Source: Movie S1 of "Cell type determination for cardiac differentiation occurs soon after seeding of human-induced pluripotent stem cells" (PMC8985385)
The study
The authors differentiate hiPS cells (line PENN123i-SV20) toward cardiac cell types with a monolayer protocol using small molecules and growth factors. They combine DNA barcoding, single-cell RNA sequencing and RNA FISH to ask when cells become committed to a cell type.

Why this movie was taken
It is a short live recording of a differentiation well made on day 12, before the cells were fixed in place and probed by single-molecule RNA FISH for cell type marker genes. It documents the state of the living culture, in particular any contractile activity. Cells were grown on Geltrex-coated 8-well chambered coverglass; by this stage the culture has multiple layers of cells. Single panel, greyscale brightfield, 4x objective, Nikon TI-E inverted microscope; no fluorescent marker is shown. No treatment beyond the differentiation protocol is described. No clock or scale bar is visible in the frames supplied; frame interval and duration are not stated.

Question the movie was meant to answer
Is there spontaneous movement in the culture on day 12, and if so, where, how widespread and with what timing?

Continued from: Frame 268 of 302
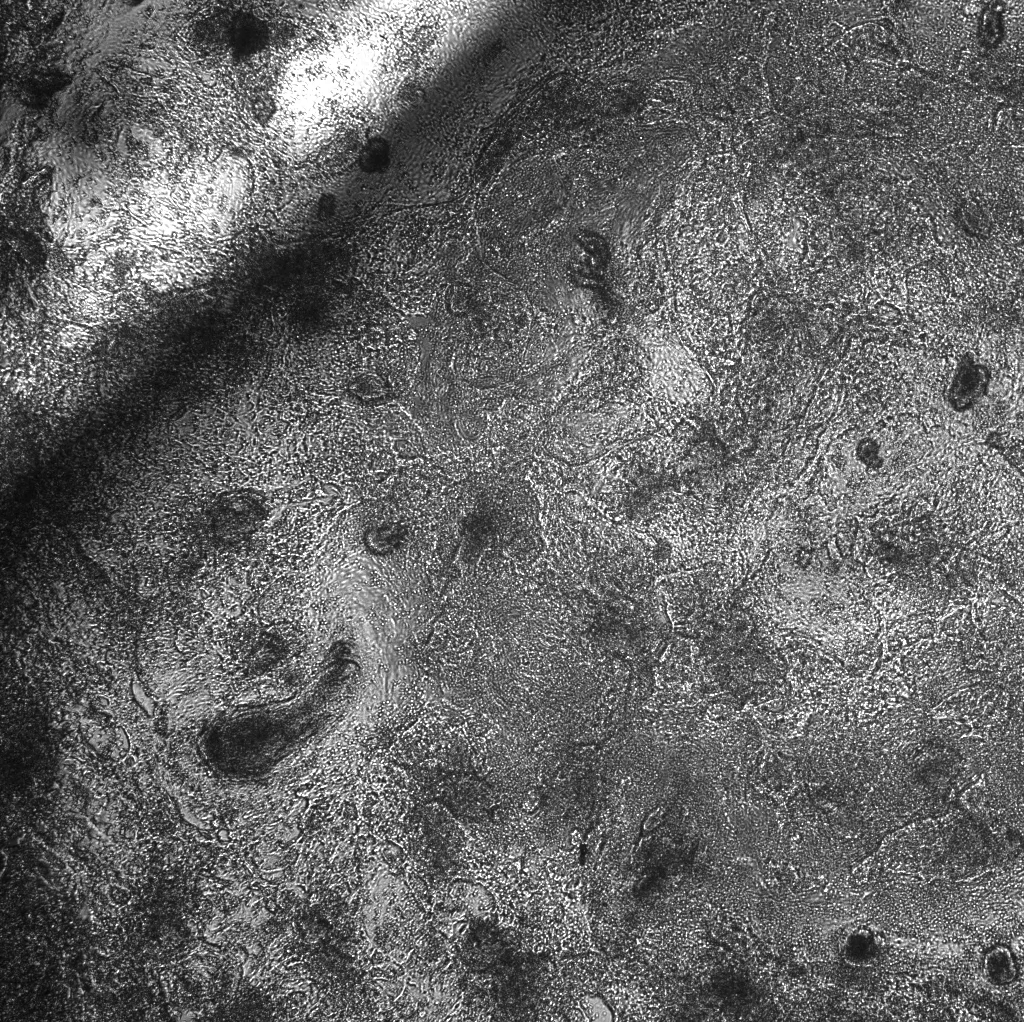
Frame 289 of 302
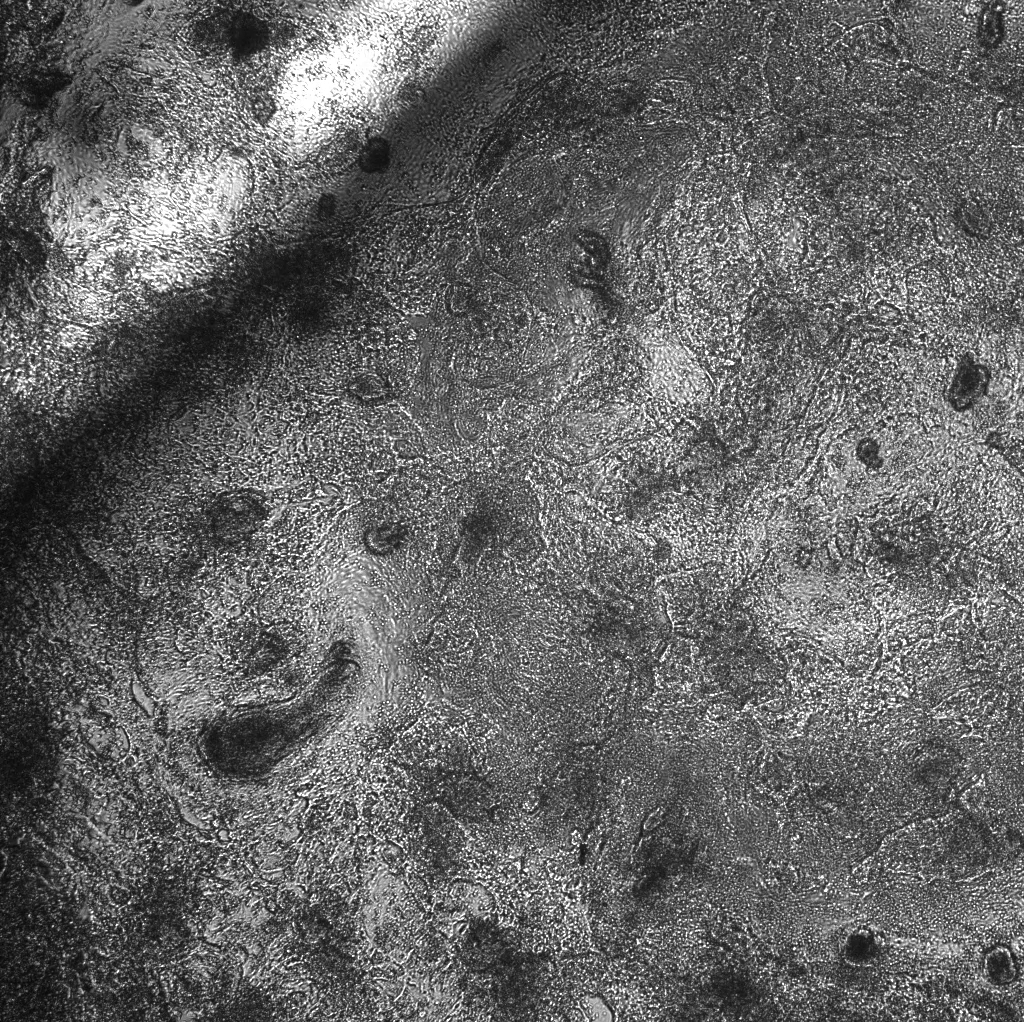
The muscle remains in its resting pause. The regions that contracted twice hold their relaxed positions, and the folds, the larger dense clump and the branching seam keep their spacing. No early beat, partial wave or isolated twitch appears.

One interval of 109 frames separates the two beats, and fewer than that have passed since the second began, so continued rest is expected if the rhythm is steady. A single interval cannot show whether it is. The pause fits slow automaticity in immature cardiomyocytes, with a source that probably lies outside the view. The cells that never moved remain ambiguous between non-muscle tissue and muscle too firmly held to shorten visibly.

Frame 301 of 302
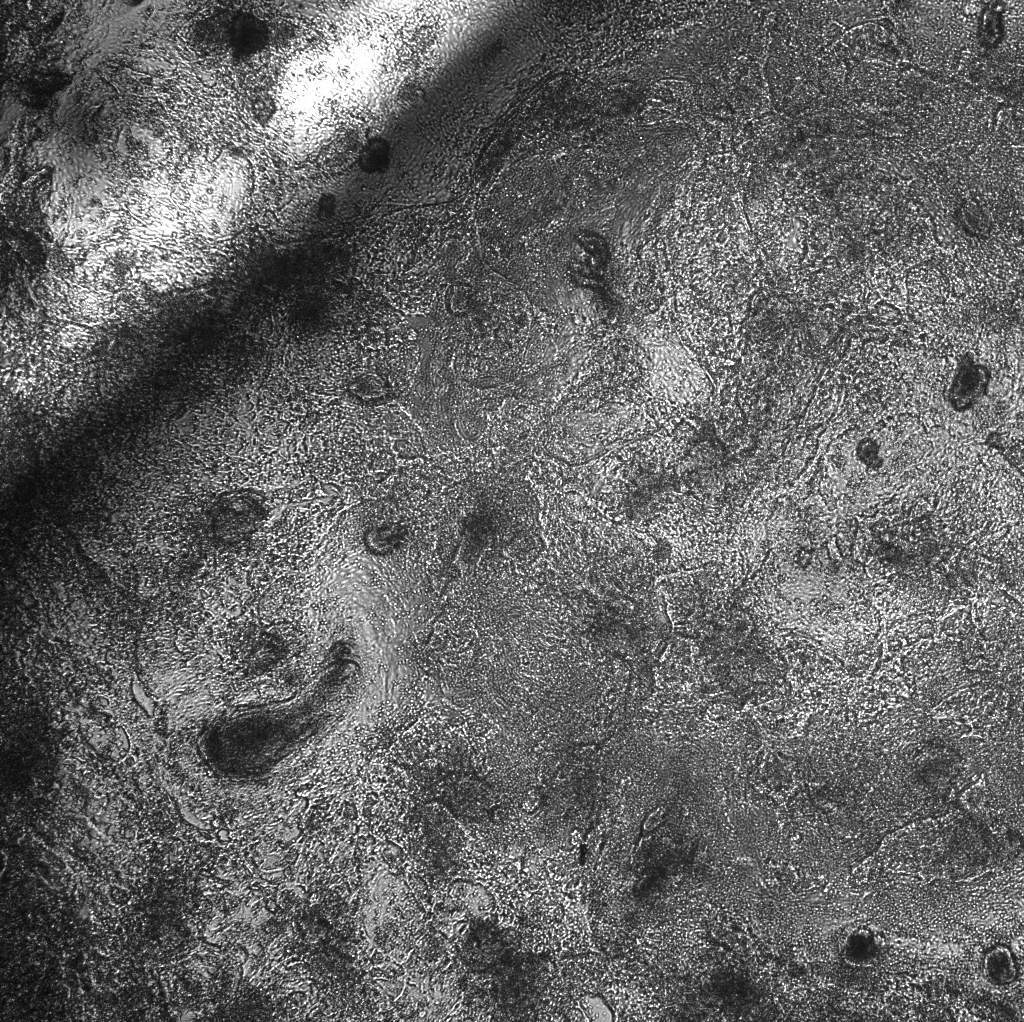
The recording ends with the culture relaxed after two beats. The contracting patches lie within a few per cent of their resting positions, and the ridge, folds and clumps are unchanged, so repeated shortening has left no lasting deformation. No third beat begins.

If the single interval of 109 frames held, the next contraction would start about 15 frames after the end, so this silence does not suggest that the rhythm has failed. The two beats matched in place, order and size, which fits a coupled network of cardiomyocytes driven by one slow source. Regions that stayed still could be fibroblast- or epicardial-like tissue, or muscle held by its attachments. Brightfield shows function but not identity, and RNA FISH in the same well can test whether cardiomyocyte transcripts fill the contracting patches.

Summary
By day 12 the hiPS cells form a confluent, multilayered tissue, and part of it is working heart muscle. In cardiomyocytes, depolarisation lets calcium in, sarcomeres shorten, and gap junctions pass the impulse on; attached non-muscle cells are pulled along or resist. Brightfield reports only the movement.

The tissue rests until frame 98. From frame 99 a patch at the border of the field, on the ridge's side away from the dark band, draws inward. Contraction then passes around the thick end of the ridge, to both sides of the band, to the central sheet and the sheet beside the branching seam, and last to the swirling tract. The beat peaks near frame 112 and is largely over by about 140. After a common pause, a second beat starts near frame 208, peaks near 221 and relaxes by about 245. It repeats the first in place, direction, order and size. The tissue then rests to the end. Relaxation is also staggered: at frame 231 early patches have mostly recovered while the central sheet still holds and the swirling tract is at its maximum.

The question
Yes, the culture moves spontaneously. Two small, fully reversible contractions occur, 109 frames apart. Each takes roughly 40 frames from first movement to near-complete recovery, with about 70 frames of rest between them. Without a frame interval, no rate in beats per minute can be given, and one interval cannot test regularity.

The movement is widespread but patchy. About a quarter of the field moves clearly, and cells gather toward more than a dozen separate foci. The strongest focus, in the central sheet, compresses its local area by about a tenth. The curved ridge, its flanking tract, the short folds and several compact clumps stay still. Activation takes about ten frames to cross the field, so the patches are coordinated but not simultaneous. A companion recording from wells of the same study beats about every 65 frames with much larger movement, so rate and extent differ between recordings, provided both were taken and encoded at the same frame rate.

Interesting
First, the wave takes the same route twice and enters from the border. A single pacemaker beyond the view, feeding a network of coupled muscle, is the simplest explanation. Contraction order is an imperfect guide, because in other hiPS cardiomyocyte sheets mechanical contraction did not always follow the order of excitation (PMC7511828). My confidence in the order of movement is high, and in the electrical route moderate. Voltage or calcium imaging over the whole well, with a cut across the suspected entry path, would test it.

Second, still islands lie among beating patches. They may be fibroblast- or epicardial-like cells, or muscle too firmly held to move, and they may divert or slow the wave. I am sure that they stay still but unsure of their identity. *TNNT2* and fibroblast-marker RNA FISH, registered to a displacement map of the same well, would separate these, with calcium imaging to find muscle that fires without moving.

Third, some patches reverse direction within one beat, and the swirling tract holds its contraction longer than others. Neighbours may pull on one another at different times; on rigid surfaces multiphasic motion of this kind disappears when the sheet is detached (PMC9299844). Longer action potentials could instead explain the hold. Comparing calcium and movement in the same patches, on glass and on a soft gel, would tell mechanical from electrical causes.

